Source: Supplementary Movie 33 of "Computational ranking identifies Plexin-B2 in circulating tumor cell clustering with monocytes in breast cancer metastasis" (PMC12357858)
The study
The authors alter PLXNB2 levels in breast cancer cells, keep the cells in suspension or on collagen, and follow them in an IncuCyte live-cell imager to test whether the protein affects how cells associate with one another.

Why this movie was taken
It is the clustering assay of Fig. S5k, condition siPB2-10, a single siRNA against human PLXNB2. Companion movies show control siRNA (31) and pooled PLXNB2 siRNA (32). The line is not named in the text available; it is probably a human breast cancer line such as SKBR3 or HS578T, but this is unsure. In the general protocol, cells are transfected twice, trypsinized to single cells and plated at 20,000 per well on non-adhesive PolyHema in 96-well plates. Single panel, greyscale transmitted light, no fluorescent marker. Scale bar 300 µm; field 1.70 x 1.27 mm. There are 8 frames with no printed clock; the frame interval is not known.

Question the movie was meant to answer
How are cells treated with this PLXNB2 siRNA arranged over time, and do they stay single or associate?

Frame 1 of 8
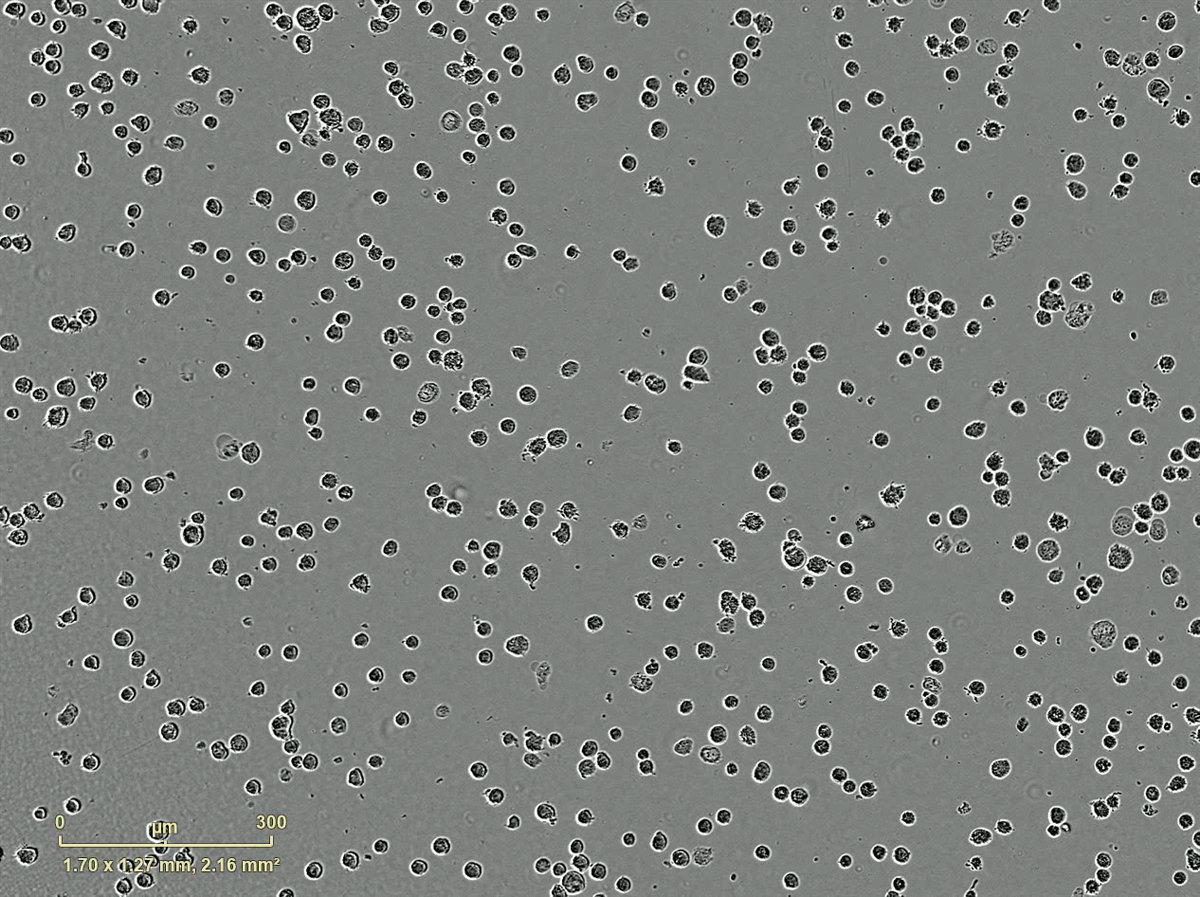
These are human breast cancer cells, probably an established line, cut off from a substrate: PolyHema denies their integrins a foothold, so the only lasting adhesion open to them is to each other. In other carcinoma cells, suspended neighbours meet by settling and drifting, join through cadherins and other adhesion receptors, then use cortical actomyosin to widen contacts and compact into clusters. Trypsin can strip surface adhesion proteins, so this may need some recovery time. Plexin-B2 is a semaphorin receptor that, in other work, signals to Rap/Ras and RhoA GTPases and so affects adhesion and contractility. The siRNA should have lowered it, though nothing here reports its level, and the experiment asks whether cells with less of it still associate.

At this point the population is largely dispersed. Most cells are single spheres roughly 20 µm across, rounded by cortical tension without spreading. Others sit in pairs or loose groups of about three to six, their outlines still separate and touching only at points, so these could be chance contacts or incomplete dissociation rather than true adhesion. Many cells have knobbly, bleb-like margins, perhaps from detachment stress or early death. A few pale, granular, low-contrast cells, along with scattered fragments, have probably lost membrane integrity.

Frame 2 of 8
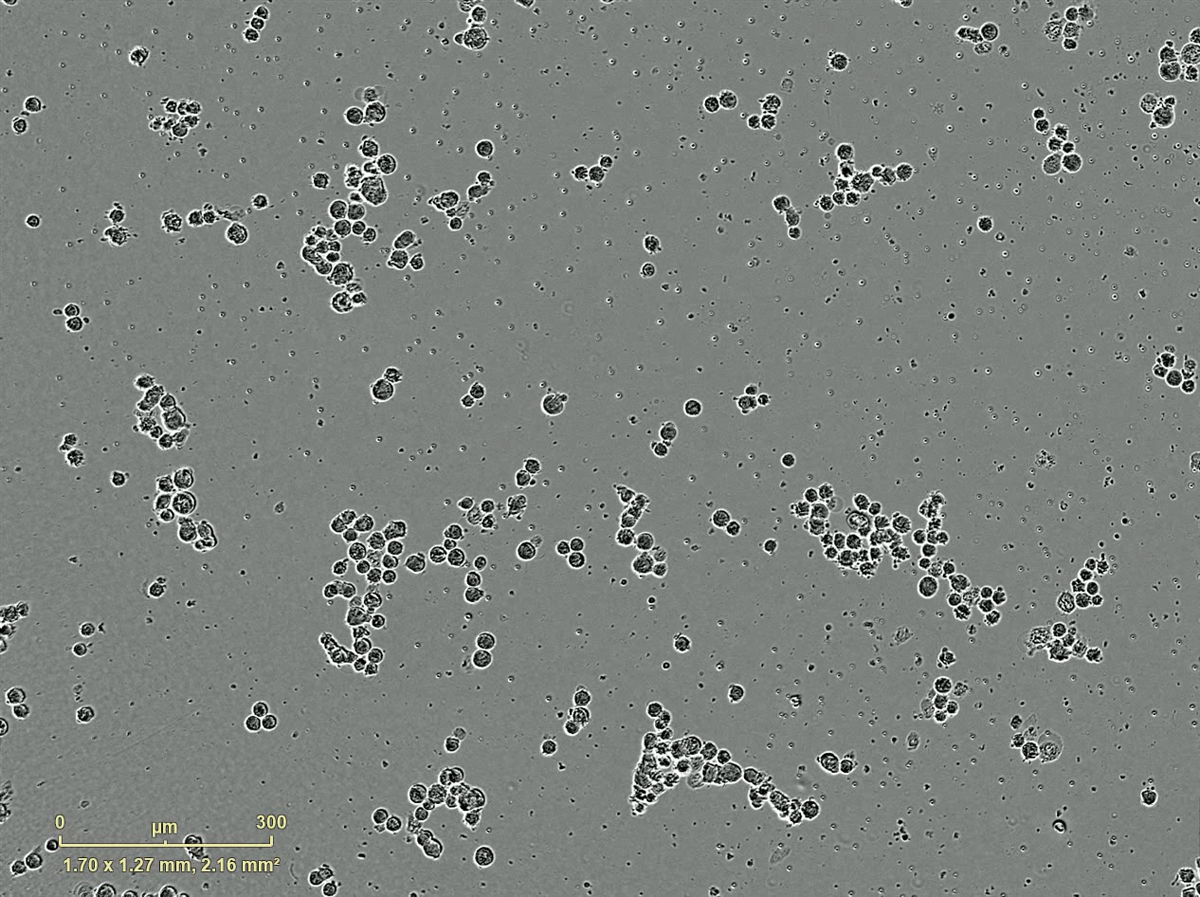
The cells have left the single state and joined neighbours, so any PLXNB2 loss from this siRNA has not prevented association. Few lone spheres remain. Most cells now sit in pairs, short chains and open, branching groups of up to several dozen, with cleared space between them. On PolyHema, cells cannot crawl by gripping the substrate, so medium currents and settling probably brought them together, and recovering adhesion receptors may then have held them. Drift alone could crowd cells, but chains joined at single contacts suggest that they stick where they first touch.

Compaction lags behind. Most members stay round with separate outlines, as if contacts are too weak or too young for cortical tension to reshape the group. The triangular mass in the lower field is the exception, with tightly packed cells and blurred boundaries. Many more tiny particles surround the cells, perhaps shed blebs or remnants of dying cells, or debris that has settled. Whether joining is slower or looser than normal requires the control movie.

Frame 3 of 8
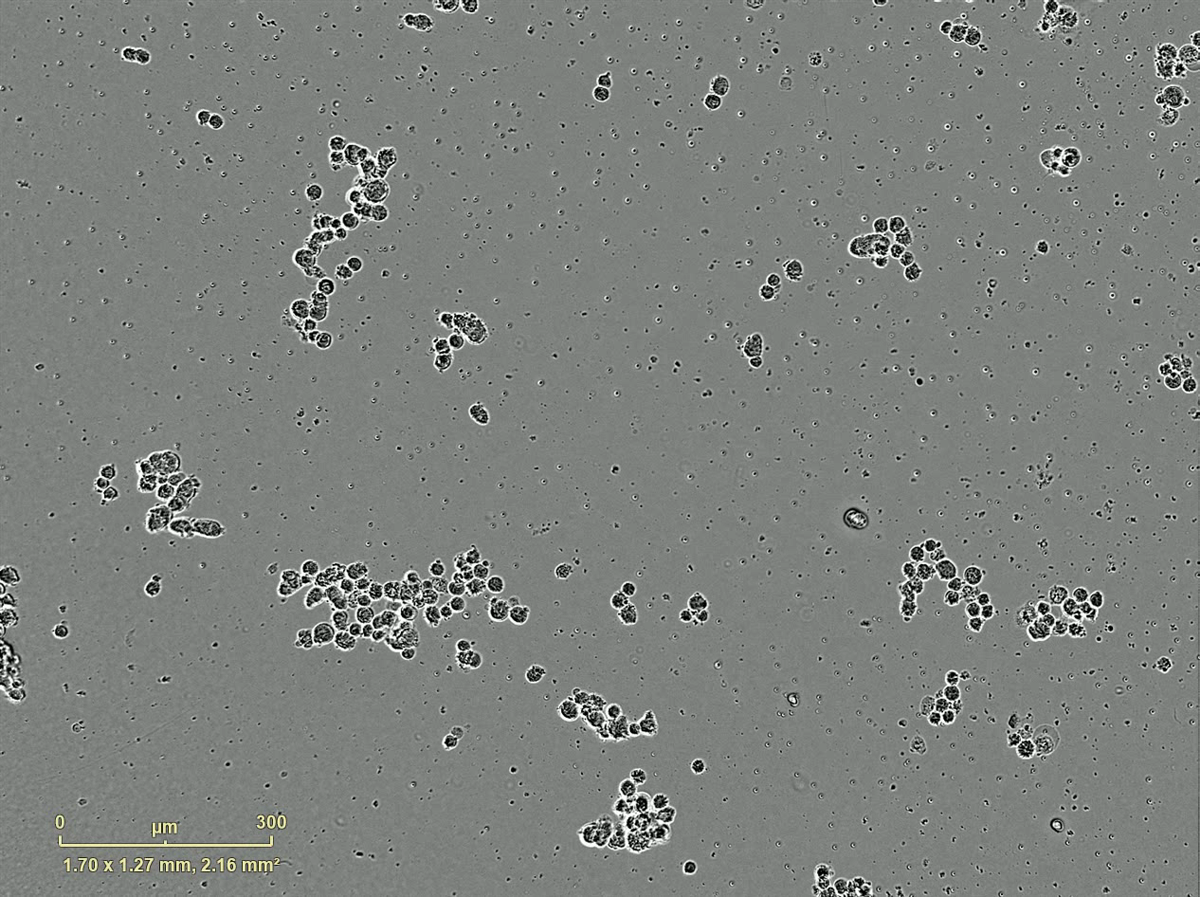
The clusters are now joining one another, so association in these siRNA-treated cells has moved beyond single-cell capture. Two neighbouring groups at the left have apparently drawn into one shorter, denser cluster. Below and to their right, a column of cells and its scattered neighbours have been replaced by a broad raft of several dozen, probably by merging, as the footprint grows from about 24,000 to 32,000 µm². Fewer lone cells and pairs remain between groups. Some right-hand groups barely moved, so the whole field did not simply shift. Local currents probably carry weakly anchored groups together, while adhesion holds them and contractility may shorten them.

The raft still consists of round, separately outlined cells with gaps, so contacts form faster than they tighten. The triangular mass is no longer recognisable; it may have drifted, rearranged or broken up, so its tight packing was not clearly lasting compaction. Loss accompanies joining: the large right-hand arc keeps less than half its area, and cell cover across the field falls by about a third while most cells still lie flat. Much of the emptier space therefore reflects cells leaving the field or focal plane, not capture by clusters.

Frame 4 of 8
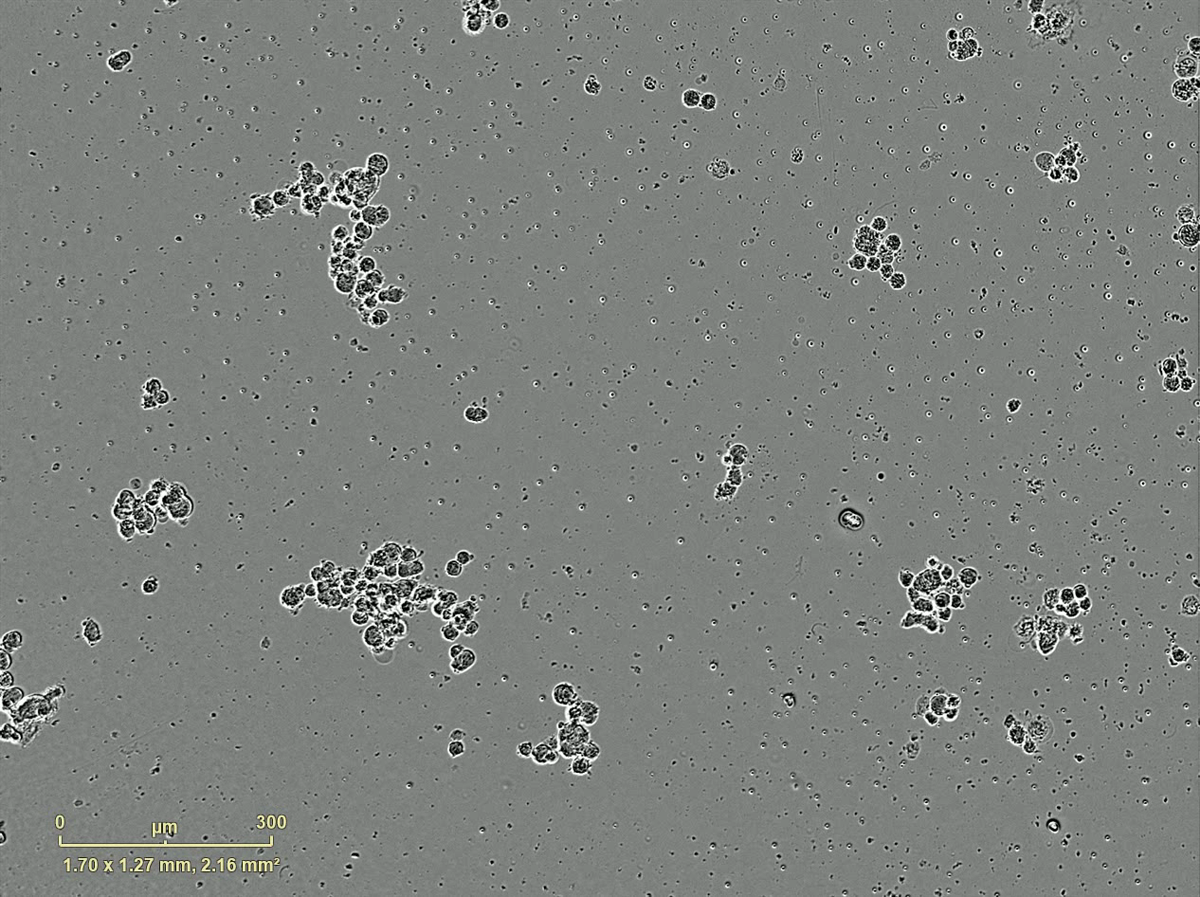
The cells now tighten the groups they have formed, so compaction is beginning to catch up with joining. The large raft draws in from roughly 360 to 280 µm long and its footprint falls by about a sixth, closing many of its gaps, and some neighbours now share blurred borders where each cell had a separate outline. The left cluster has folded its trailing arm into a shorter clump. On the right, the two arms of an open arc have folded into one denser cluster while staying in place, which favours pulling from within over transport by currents. In other carcinoma cells, growing adhesions and cortical actomyosin widen contacts this way, and that is probably happening here despite any PLXNB2 loss.

Tightening is uneven: the upper-left chain has thickened and bent but remains elongated, many edge cells stay round, and the group beside the folded arc has parted into two lobes with only slight contact. At the lower centre one irregular group remains where two lay; it covers only about half their combined area, so one more likely drifted away than merged. Several small groups have also gone from their previous positions, so capture by clusters is not certain.

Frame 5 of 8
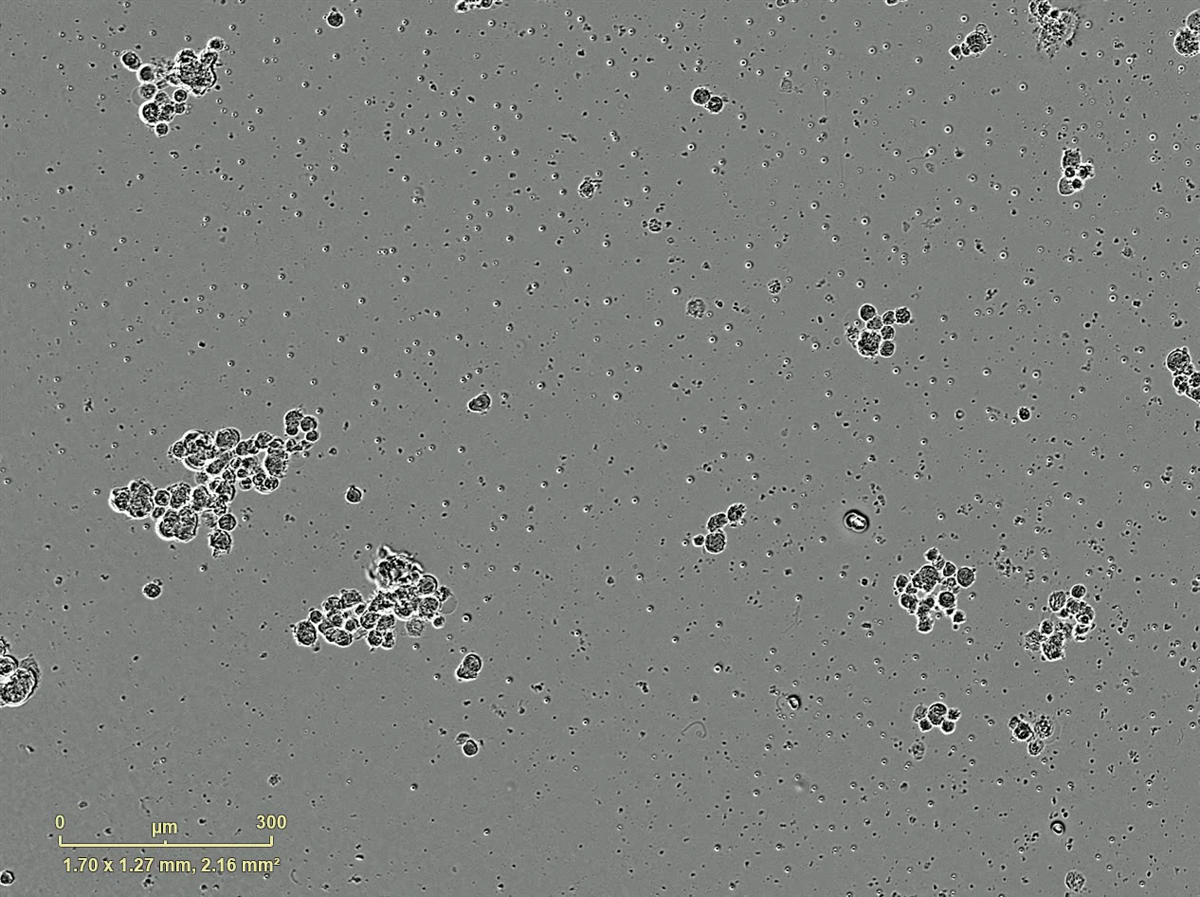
Clusters are now merging with clusters, so what the siRNA-treated cells stick to is increasingly another multicellular group. The upper-left chain has gone from its place, and the compact left cluster has become an irregular aggregate about 300 µm long. Its footprint, about 30,000 µm², nearly equals that of the chain and cluster together (31,000), so the chain probably drifted in and stuck; a shift of over 300 µm in one interval suits fluid transport better than contraction. Gaps and separate lobes inside the aggregate suggest the parts have attached but not yet remodelled.

The raft has shortened again, to roughly 230 µm, and a blurred, out-of-focus mass at its upper edge suggests cells piling into a third dimension. A small group beside it draws closer within one outline, a modest sign of contact widening. By contrast, the right-hand cluster keeps its length of just under 140 µm: a large central lobe persists while cells around it stay separately outlined, so pulling there has apparently stalled rather than reversed. A cluster new to the upper left and the loss of the lower-central group show that traffic across the field edge cannot be excluded.

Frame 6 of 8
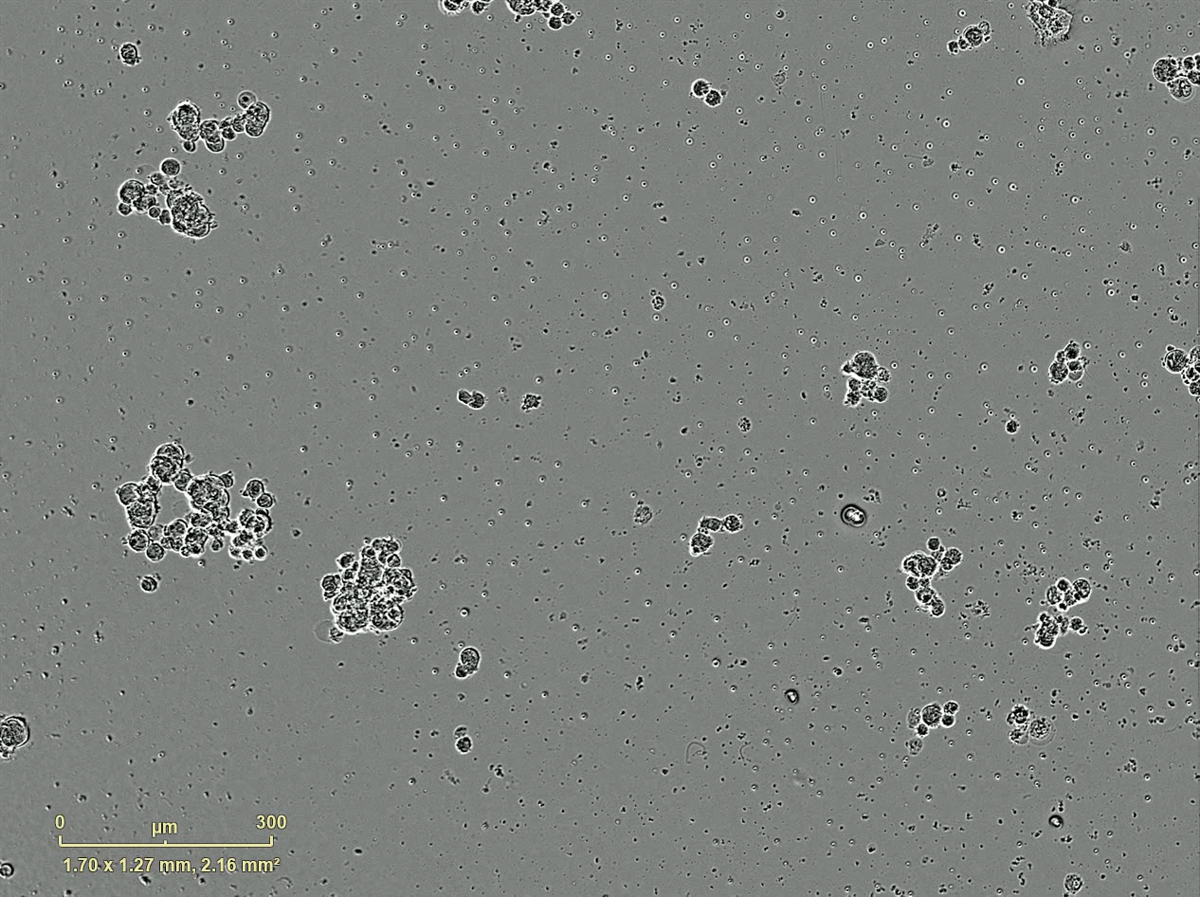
The larger groups are now remodelling from within, turning from flat rafts into thicker aggregates. The raft beside the left aggregate shrinks from about 230 µm long to roughly 140 µm in both directions, its gaps mostly close, and the blurred mass is no longer distinct, probably incorporated or rotated into the cluster. Such rounding suits cortical actomyosin pulling on adhesions to reduce exposed surface, though reorientation could contribute.

The left aggregate also shortens, to about 225 µm, but by gathering into tight lobes joined by narrow bridges around a cell-free opening. Local compaction seems to outpace remodelling between recently joined parts. In the central-right group, several once-separate spheres now share one lobe and the footprint falls by about a third with little displacement, which fits internal pulling, although some cells may have stacked or detached; nearby groups remain irregular.

Two clusters occupy the upper left where one lay. The lower repeats the earlier cluster's arrangement, a dense lobe linked through pale, granular cells to a smaller lobe, and has probably drifted there. The two together cover about half as much area again as the earlier one, so the upper cluster is probably a newcomer; splitting alone would not add area.

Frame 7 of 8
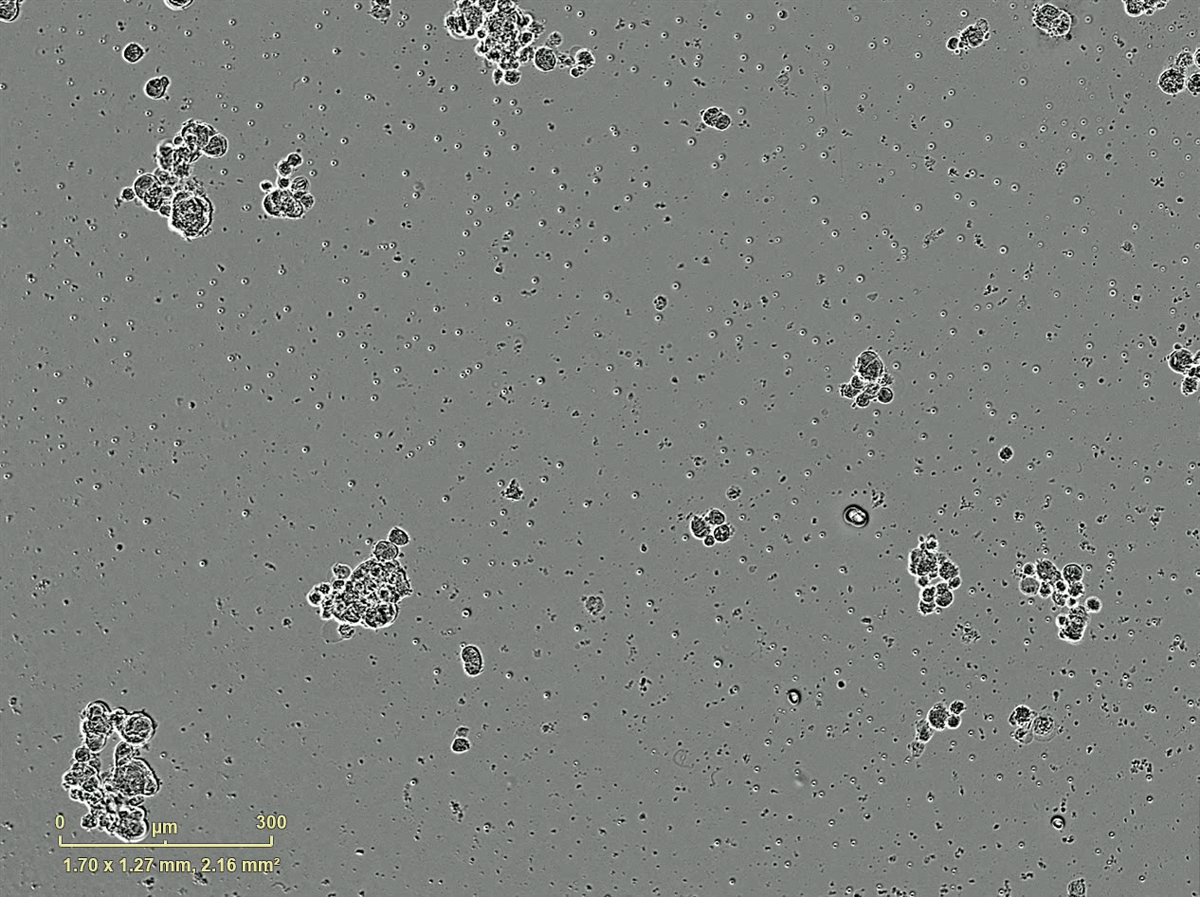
The cells within the larger clusters are now fusing their outlines into continuous surfaces, the clearest compaction so far. The raft's core becomes a dense mass with a smooth, curved margin, while its footprint barely changes, so the cells are now smoothing the surface more than shrinking the group. Growing adhesions and tension along the outer cells probably flatten such a surface, so any PLXNB2 loss has not blocked this step. Round cells still protrude at its edge, including two in a short chain, and could be recent arrivals or cells not yet drawn in. Just below, an unequal pair settles into one oval outline, with a notch still marking the junction.

The lobed left aggregate has gone from its place, and one about 200 µm long, also built around an opening, lies nearly 400 µm away at the lower left. It is probably the same aggregate carried by fluid, perhaps joined to the rounded cluster at that edge.

In the upper left, the lower cluster has gained cells while a smaller group sits apart, so joining and partial splitting both remain possible. At the top edge, where only the rims of clusters had shown, a large cluster has moved further in, confirming traffic across the field boundary.

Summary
PolyHema denies these breast cancer cells a substrate, so lasting adhesion must come from one another. Known from other carcinoma cells, suspended neighbours stick through cadherins and other receptors, and the actin cortex then helps widen contacts (PMC6361217); neither was labelled here. No clock is printed, so times are frame numbers. In frame 1 most cells are single spheres about 20 µm across, with some pairs and small loose groups. By frame 2 most have joined chains and open groups. In frame 3 groups combine into a raft of several dozen cells, still separately outlined, while cell cover in the field has fallen to about half its starting value. The raft then shortens from about 360 µm (frame 3) to 280 (frame 4), 230 (frame 5) and 140 µm (frame 6), and in frame 7 its core smooths without shrinking much further. Whole clusters also meet, probably carried by fluid, as when the left aggregate forms in frame 5 with nearly the summed area of its two parts. Joining is therefore fast and compaction slow and uneven: many edge cells and smaller groups remain loose in frame 7. Frame 8 repeats frame 7, so the movie holds seven time points.

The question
Cells given this siRNA do not stay single. They start dispersed (frame 1), associate by frame 2, gather into fewer groups in frames 3 to 5, and partly compact in frames 4 to 7; a few singles and pairs persist. The control field (movie 31), which starts with similar cell cover, leaves the single state just as early but builds much larger clusters: its area-weighted mean footprint is 30,000 to 40,000 µm² in frames 2 to 7, against 10,000 to 13,000 here, and its largest cluster 72,000 to 90,000 against 21,000 to 32,000. The pooled siRNA field (movie 32) lies closer to this one, at 13,000 to 18,000 in frames 2 to 5 and about 8,000 later. The pattern fits an siRNA that limits how far clusters grow rather than whether cells touch. It remains one field per condition: the control keeps more cells in view, clusters cross field edges and stack, and knockdown is not shown. The effect may also depend on cell type, since PLXNB2-knockout human embryonic stem cells formed larger floating aggregates that broke up easily under shear (PMC8517024).

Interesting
First, compaction is local. Smooth lobes coexist with round, loosely held cells in the same aggregate (frames 6 and 7). Cells may differ in remaining PLXNB2, cadherin or contractility, or in contact age. I am confident of the pattern, not the cause; co-imaging PLXNB2, E-cadherin and phospho-myosin, with a myosin inhibitor, would test it.

Second, a small group beside the raft draws into one outline by frame 5, looks like an unequal pair in frame 6, and becomes an oval with a notch in frame 7. Contact widening is likeliest, and the notch argues against complete fusion, but early cell-in-cell invasion is possible; confidence is low. Two-colour membrane labelling with confocal imaging would separate these.

Third, tiny particles rise from about 300 to 1,500 by frame 3 and persist, while cell cover falls to little over a third by frame 7. Similar particle rises occur with control and pooled siRNA, and cover falls there too, to about 60% and a third, so neither is specific to this siRNA. Many ring-shaped particles stay fixed on the well floor (about four in five between frames 4 and 5), as settled debris or blebs would; the darker specks are not traced. Death from lost anchorage is possible but unproven. Annexin V and caspase reporters, with cell-free wells and whole-well imaging, would separate dying from leaving.

